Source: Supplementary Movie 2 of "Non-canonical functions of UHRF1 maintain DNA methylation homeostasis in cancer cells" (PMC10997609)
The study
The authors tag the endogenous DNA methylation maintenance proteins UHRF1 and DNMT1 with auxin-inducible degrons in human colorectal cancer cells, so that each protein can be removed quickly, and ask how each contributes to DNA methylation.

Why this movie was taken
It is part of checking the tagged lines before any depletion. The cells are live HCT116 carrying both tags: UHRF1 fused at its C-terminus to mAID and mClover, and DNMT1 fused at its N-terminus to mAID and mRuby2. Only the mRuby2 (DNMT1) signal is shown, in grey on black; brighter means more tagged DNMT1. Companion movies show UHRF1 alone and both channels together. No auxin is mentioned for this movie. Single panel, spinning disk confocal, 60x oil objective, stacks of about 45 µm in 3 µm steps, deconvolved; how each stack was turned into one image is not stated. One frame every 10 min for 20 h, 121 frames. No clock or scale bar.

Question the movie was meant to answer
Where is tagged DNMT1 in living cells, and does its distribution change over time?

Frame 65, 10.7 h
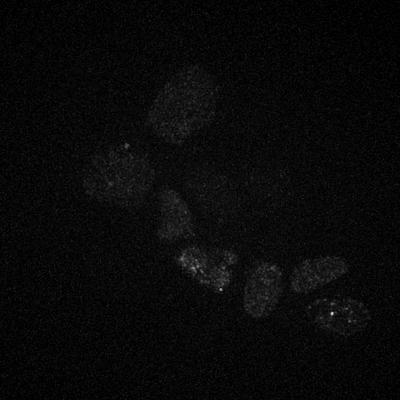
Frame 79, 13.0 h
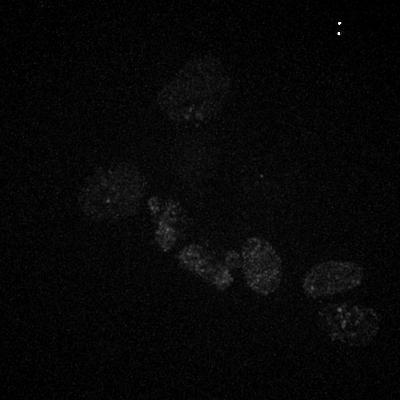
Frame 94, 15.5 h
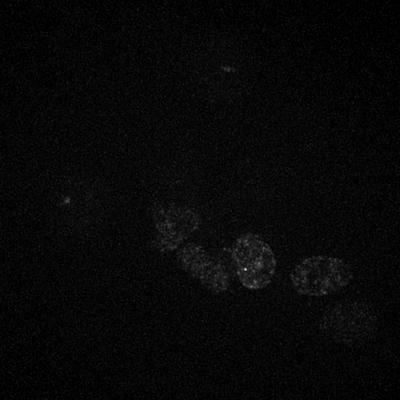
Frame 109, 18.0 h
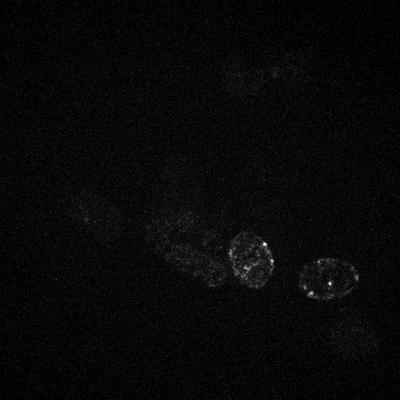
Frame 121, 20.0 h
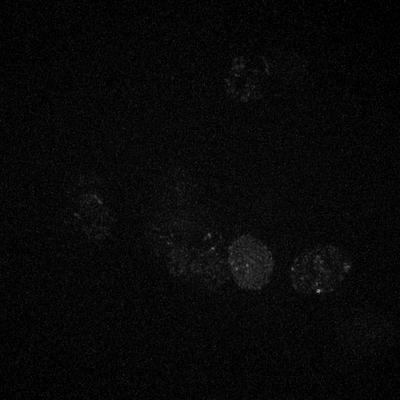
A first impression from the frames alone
A probable micronucleus is rimmed with DNMT1 foci when its main nucleus has become nearly even. Seen: the small body stands out as a ring of foci around 17.7-18.2 h and holds a few bright foci to 20.0 h, while the main nucleus beside it is faint and nearly even. The companion UHRF1 movie (from the notes) marks it as nuclear. Known: micronuclei often replicate late or incompletely, and the nuclear periphery carries late-replicating heterochromatin. Inference: its DNA may still be replicating, or may hold hemimethylated sites that keep recruiting DNMT1 after the main genome is done. Delayed maintenance could leave a methylation defect on the trapped chromosome. Dimming of the main nucleus by depth or bleaching is an alternative.

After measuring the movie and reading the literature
A micronucleus shows DNMT1 foci out of step
In one cultured cancer cell, a small extra nucleus showed bright spots of the DNA-methylating enzyme DNMT1 at its edge for the last two hours of the movie while the cell's main nucleus looked nearly even, so the two seem out of step, but which one is ahead was not tested.

What could not be tested comes first. There is one micronucleus in one cell, no PCNA, EdU or DNA stain, no raw stack, and both companion movies show the same field. Replication state and cause are therefore inferred.

The observation holds, in a narrower window. UHRF1 shows a round body budding from the larger daughter soon after mitosis and standing apart later. In frames 110-121 its brightest DNMT1 spot exceeds the brightest spot anywhere in the main nucleus, rim included, in 11 of 12 frames; frame 114 fails. Mean DNMT1 is by then equal in the two. The spots sit on the rim and follow UHRF1 (r=0.59, shifted control 0.00). The sister nucleus is also nearly even. The mother's round body, before mitosis, never reached this level in 36 frames. The earlier part of the first reader's window is weak: 2 of 5 frames over 105-109.

The explanation is only partly supported. A micronucleus that started late is not what the movie shows: micronuclear foci rise at frame 62 and those of the main nucleus at 63. I do not claim a lead, because the same disc test was positive by chance in two quiet frames. Nor is it likely that the main nucleus had finished. It is under ten hours past S entry, while the two neighbours whose entry could be read made their large later foci 12-14 hours after entry and ended near frame 120. This yardstick is two nuclei from another cell group. The main nucleus also lost half its signal and showed no later foci before the movie ended, so a finished main nucleus remains possible (about 20%).

My preferred reading is that the two compartments are in different parts of the S-phase pattern. The micronucleus may hold chromosomes rich in late-replicating, rim-bound chromatin, or its clock may run ahead. Loss of focus is less likely, since UHRF1 texture and edges in the main nucleus stay sharp.

The paper reports only colocalising S-phase foci; the figures and supplements opened never mention a micronucleus. The nearest paper opened, PMC6051344, followed PCNA foci live in micronuclei and found about 40% near-normal; PMC6910827 describes EdU-positive micronuclei beside negative nuclei. Asynchrony is therefore known. What is left as new is a live view of DNMT1 and UHRF1 in one micronucleus. A methylation defect is untested. The deciding experiment is PCNA with DNMT1 and UHRF1 in many micronucleated cells followed to mitosis.

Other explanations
1. First reader: main nucleus done, MN late or still hemimethylated. FOR: foci last to the final frame; late micronuclear replication is published; A's foci faded by about frame 90 and did not return. AGAINST: no late onset; A is only 9.7 h into S by the two-neighbour yardstick. About 20%.
2. Optical: foci in A lost to depth, projection or bleaching. FOR: A's mean fell from about 30 to 15; projection method unstated. AGAINST: MN and A have equal means at the end; A's UHRF1 texture (0.08-0.10) and edge sharpness do not worsen. About 10%.
3. Spots belong to the dim nucleus passing behind (about 105-118). AGAINST: they remain at 119-121 (3 of 3 frames above all of A) and match UHRF1 detail. About 4%.
4. Damage- or rupture-related recruitment. Untestable here; retained UHRF1 argues against gross rupture. About 6%.

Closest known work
Nearest opened: PMC6051344, live PCNA foci in micronuclei and their own primary nuclei in RPE-1 (49 cells); about 40% near-normal timing, most with little or no replication. Same: live replication-type foci compared between MN and its nucleus. Left as new here: DNMT1 and UHRF1 as the marker, endogenous tags, HCT116, one cell.
PMC6910827 (opened): EdU in transferred micronuclei, often asynchronous; includes an MN-positive, nucleus-negative class (RPE1 quantified, n=78). Fixed cells.
PMC8080619 (opened): review; delayed MN replication, and cites replication in lamina-positive MN.
PMC6721583 (opened): MN still in S when the main nucleus enters mitosis.
PMC10322720 (opened): histone marks in MN, H3K9me3 preserved or enriched; the passages read do not deal with DNMT1 or UHRF1.
PMC9224279 (opened): 5mC in fixed plant micronuclei.
PMC3447815 (opened): PCNA patterns, mid-S peripheral, late-S few large foci.
PMC12873607 and PMC8591534: abstracts only.

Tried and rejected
Lobe of the main nucleus: unlikely, UHRF1 gap in several frames. Unfair comparison (interior discs only): found on recheck and redone with the rim; 12 of 12 became 11 of 12. Claimed 10-20 min lead at S entry: withdrawn as a finding, since MN discs beat all A discs in 2 of 7 quiet frames (57, 60). Frames 101 and earlier: rejected, neighbour's rim too close. Small-shift test of the MN circle: median value stays above 14 in 11 of 12 frames, but shifted circles that miss the rim fall to 4-14 in most frames, so single-frame values depend on placement. UHRF1 texture as a phase marker: C drops after S (0.099 to 0.066), D only from 0.173 to 0.128; A at 121 is 0.100, not decisive. Hot pixels: rejected, foci recur and match UHRF1. Duplicate frames: none. Watershed of the MN and sister failed; the MN circles and C/D early tracks are hand-placed.

